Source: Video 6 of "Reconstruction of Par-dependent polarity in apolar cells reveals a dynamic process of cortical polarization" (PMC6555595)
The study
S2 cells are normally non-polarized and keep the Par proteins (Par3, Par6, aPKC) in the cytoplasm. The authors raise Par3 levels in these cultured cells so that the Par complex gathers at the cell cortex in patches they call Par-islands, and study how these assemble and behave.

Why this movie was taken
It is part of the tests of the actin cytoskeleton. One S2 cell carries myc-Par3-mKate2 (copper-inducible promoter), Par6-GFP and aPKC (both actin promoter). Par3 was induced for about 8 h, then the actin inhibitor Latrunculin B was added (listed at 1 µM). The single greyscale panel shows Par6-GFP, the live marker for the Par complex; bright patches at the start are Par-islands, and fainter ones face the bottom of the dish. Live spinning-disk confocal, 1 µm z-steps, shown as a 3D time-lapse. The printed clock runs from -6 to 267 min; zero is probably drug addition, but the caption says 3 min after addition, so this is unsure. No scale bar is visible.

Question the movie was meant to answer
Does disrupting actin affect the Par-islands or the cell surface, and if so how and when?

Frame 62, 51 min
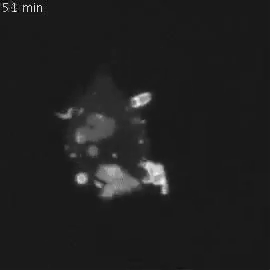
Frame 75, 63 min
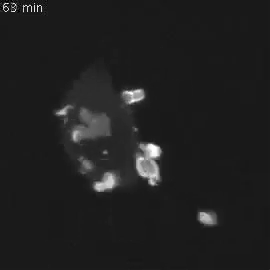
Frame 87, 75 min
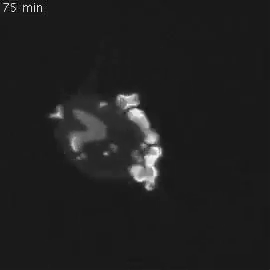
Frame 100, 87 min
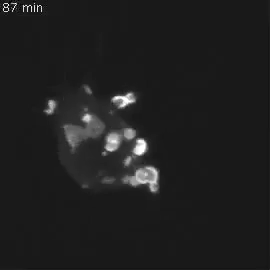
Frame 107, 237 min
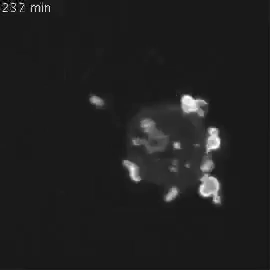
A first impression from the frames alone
Three outlying Par-islands may form a nearly fixed frame within which the cell body moves. Seen: from about 42 to 90 min the hooked island (not described in the notes), the capsule and the bud change shape but hardly change position, while the cone, outline and other islands between them keep remodelling. After the 90-237 min gap, if the field is realigned on the bud and capsule, the far-lying island falls fairly near where the hooked island was, only farther from the body. The far island, bud and one piece of the capsule then stay put to 267 min while the body slides between them. Inference: the far island may be the old hooked island left on an adherent membrane anchor as the body withdrew, not a newly extended process. Par-coated membrane might adhere preferentially, or islands may be trapped where the membrane already sticks. This would explain why some islands are steady for hours and others cross the cell in minutes. The identity across the gap is unproven.

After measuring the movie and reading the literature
Some Par-islands hold still while cell shifts
In one fly cell treated to disrupt actin, three outlying protein-coated bumps and a patch facing the dish kept nearly the same spacing for about 48 minutes while all other bumps moved or vanished, perhaps because those points stick to the coated glass, which was not tested; a far bump seen hours later is probably not one of the three.

One cell was filmed, and no test of contact with the dish is possible from this file: there is no height information, membrane dye or stage record. What follows is about motion; adhesion is inference.

When the actin cortex of this Par3-loaded S2 cell is dissolved, its flat Par-islands round up and push out the membrane, as the authors report. The first reader noticed that three outlying islands seemed to stay put while the rest churned.

That contrast is real for 42-90 min. In absolute terms nothing is still: islands and body drift about 20 px left together, and the panel was probably re-cropped. After removing the drift measured on a ventral patch alone, 4 of 24 island sites are occupied in 12-15 of 17 timepoints: capsule, hooked island, bud, and the rim of that patch, which is not independent. The next site reaches 4. A step-by-step linker agrees at a loose gate, less cleanly at a strict one. During this period, however, the body's centre moves almost with the frame, so the 'body moving within a frame' is weak there.

Across the unfilmed gap to 237 min, bud, capsule and ventral patch agree on one shift, as does 1 of 7 other islands. Then, over only three timepoints, 4 of 10 islands stay within 6 px, against a chance mean of 0.09, while the body's left edge slides 14-24 px; 1 of 10 follows the body. Two of those four lie over the body, and the main capsule blob does not stay, only its tail. So fixed islands are not simply the outlying ones.

The most economical cause is attachment of a few points to the poly-L-ornithine-coated glass. A stiff internal scaffold remains possible.

The added claim, that the far island is the hooked island left behind, has the evidence against it: it lies 28 px, about 3 um, from the expected place, whereas the hook-capsule distance had ranged over 9 px in 48 min. A very faint streak toward the body is no stronger than compression ghosts.

Fig 13E shows the three islands at 90 min, unmarked, and the passages read never mention fixed islands. The nearest opened paper, on neuroblasts in LatA, reports membrane domains becoming nearly static; macrophages on polylysine leave membrane behind after latrunculin. What is left as new is pinned and mobile Par-islands side by side in a single cell, a modest case whose link to Par proteins is untested.

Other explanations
(a) Fixed to a stiff cell scaffold (microtubules, organelles) rather than glass, about 20%. For: the body drifts with them from 42 to 90 min; two late fixed spots overlie the body. Against: body outline slides past them later.
(b) Slow, actin-free membrane, so isolated islands move little, about 10%. For: PMC8174105 reports membrane domains becoming nearly static in LatA. Against: 20 of 24 sites in the same cell are occupied in 5 or fewer of 17 timepoints.
(c) Rendering, re-centring or tracker artefact, about 10%. A common drift and a re-crop are real, but cannot produce fixed spacing with a sliding body; the site test does not use linking.
(d) For the far island only: a new protrusion or another island, about 80%. For: far-out islands appeared at 12, 27, 54, 60 and 63 min, and it misses the hook's place by 28 px. Against: those were displaced at every timepoint, whereas this one holds within about 3 px over 30 min.

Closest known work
Nearest: PMC8174105 (opened by passages). In neuroblasts LatA makes membrane domains nearly static, and aPKC patches persist on them. Same: Par-marked membrane domains outlast actin and stop moving. Differs: it describes domains halting generally, in tissue; no pinned and mobile islands side by side, no dish. Left as new here: that mixture, in one cell.
PMC6750930 (opened by passages): macrophages on poly-D-lysine given latrunculin after adhering leave a ring of membrane particles on the substrate as they retract. Same: actin loss, polycationic substrate, membrane stays attached while the cell moves. Differs: ~30-nm particles, no Par proteins.
PMC4847871 (opened by passages): cytochalasin-treated fibroblasts form long finger-like processes without F-actin; 72 h, spread cells.
Not opened: migrasome/retraction-fibre reviews PMC7617726 and PMC11473597; PMC6524966, actin-dependent Par flows in neuroblasts.

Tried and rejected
Image position as dish position: rejected. First linking script failed and was rewritten. Off-body count in control movies: failed its control, discarded. Tether profile: nothing above control on the chosen line, a 3-4 grey-level streak on direct inspection, undecided. Upper-background dotted trails as retraction fibres: rejected as codec residue, since smears stay at the same pixels through the 65-px jump. Raw ventral-patch template across the gap first matched a bright island elsewhere (shift +62,-20); clipping to the dim range gave a consistent shift, but with modest NCC 0.54. 'Only outlying islands are fixed': rejected, two late fixed spots lie over the body.

